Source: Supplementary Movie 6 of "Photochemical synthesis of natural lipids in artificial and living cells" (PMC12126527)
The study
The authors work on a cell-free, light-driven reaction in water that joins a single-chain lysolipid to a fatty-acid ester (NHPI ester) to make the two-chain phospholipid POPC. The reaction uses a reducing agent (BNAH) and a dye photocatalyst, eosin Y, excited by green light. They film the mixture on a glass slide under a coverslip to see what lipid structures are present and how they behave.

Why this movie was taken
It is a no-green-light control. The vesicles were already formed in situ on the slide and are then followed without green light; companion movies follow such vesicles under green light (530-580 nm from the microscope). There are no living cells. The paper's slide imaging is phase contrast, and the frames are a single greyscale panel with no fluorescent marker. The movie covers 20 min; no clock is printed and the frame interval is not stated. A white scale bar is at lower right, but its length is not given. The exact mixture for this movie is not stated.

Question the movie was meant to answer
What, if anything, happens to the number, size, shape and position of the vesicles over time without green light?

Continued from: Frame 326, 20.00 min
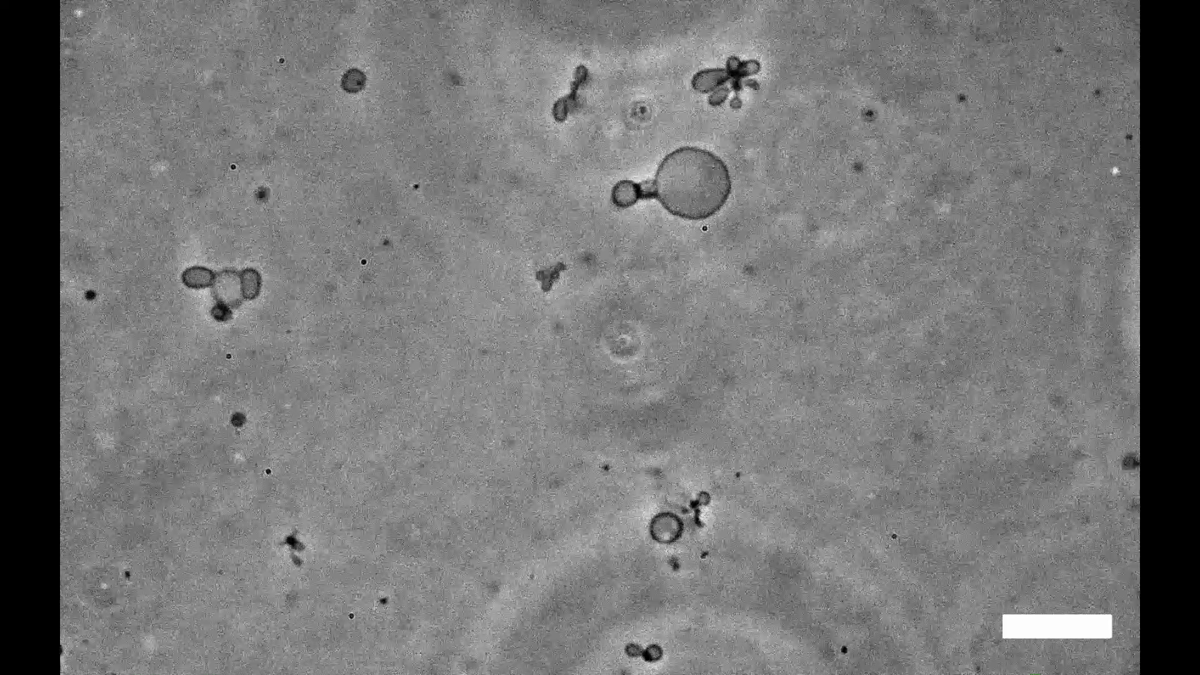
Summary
When made, POPC can assemble into bilayer vesicles; without excited eosin Y, its light-driven supply should stop. From 0.00 to 20.00 min, thermal motion turns and flexes the existing vesicles, and sizes change little. The largest, still linked to its smaller neighbour, widens about 4% by roughly 11 min and then stays level. The lower single vesicle widens by up to a tenth, then narrows to nearly a tenth below its start, ending on the opposite side of its dense material; the untethered vesicle keeps its size and ends about three diameters away. The left cluster's pear-shaped lobe settles against its pale host by about 3 min and stays. Small chains open and close, as at 5.23, 9.97 and 20.00 min, so hidden lobes can mimic new buds. A blur at 12.18 min clears by 12.25 min, but the assemblies are jolted and the junction lobe switches sides. Seconds later, at about 12.3-12.4 min, a round lobe in the upper cluster becomes, within one frame, a pear opening broadly onto the core, and stays so.

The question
Mostly answered. The vesicles show no division, rupture or sustained growth, and their positions change by diffusion, pivoting and one brief jolt. Two qualifications matter: early small widening of the largest and lower vesicles, and one probable fusion or neck opening in the upper cluster. In an illuminated companion movie a round vesicle widened about 30% in some 13 min, while another put out fingers and thin tubes; neither is seen here, so the contrast fits light-driven supply, though this is one field and the exact mixtures are not stated. Total number cannot be settled, because small particles enter and leave focus. The upper cluster's thin-stemmed lobe blurs in place near 18.5 min, probably by tilting out of focus; later loss cannot be excluded.

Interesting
1. Existing lipid may still remodel vesicles in the dark. The pear-shaped lobe is nearly twice as long as the round one it replaced and equally wide, so it probably merged with lipid or a small vesicle at its stalk, perhaps triggered by the jolt. Moderately sure of the lasting change, unsure of fusion. Test with two membrane dyes and an aqueous dye, while gently perturbing unlit samples.

2. A little membrane may be added without deliberate green light. A 4% wider sphere has about 8% more membrane, and another light-responsive system budded after area gains near 5% (PMC6096984); here the largest shows no bud. Lipid uptake, swelling, flattening or stray excitation from the imaging lamp could contribute. Low confidence. Test by omitting eosin Y or filtering the lamp, with z-stacks to separate area from flattening.

3. Dense lipid may anchor assemblies to glass, and links differ. The lower vesicle leaves its dense frame while that frame stays nearly in place, and thin-stemmed lobes swing widely whereas the pear-shaped lobe does not. Moderately sure. Test with passivated glass and interference reflection microscopy, and with fluorescence recovery across a stem to tell membrane necks from adhesive threads.

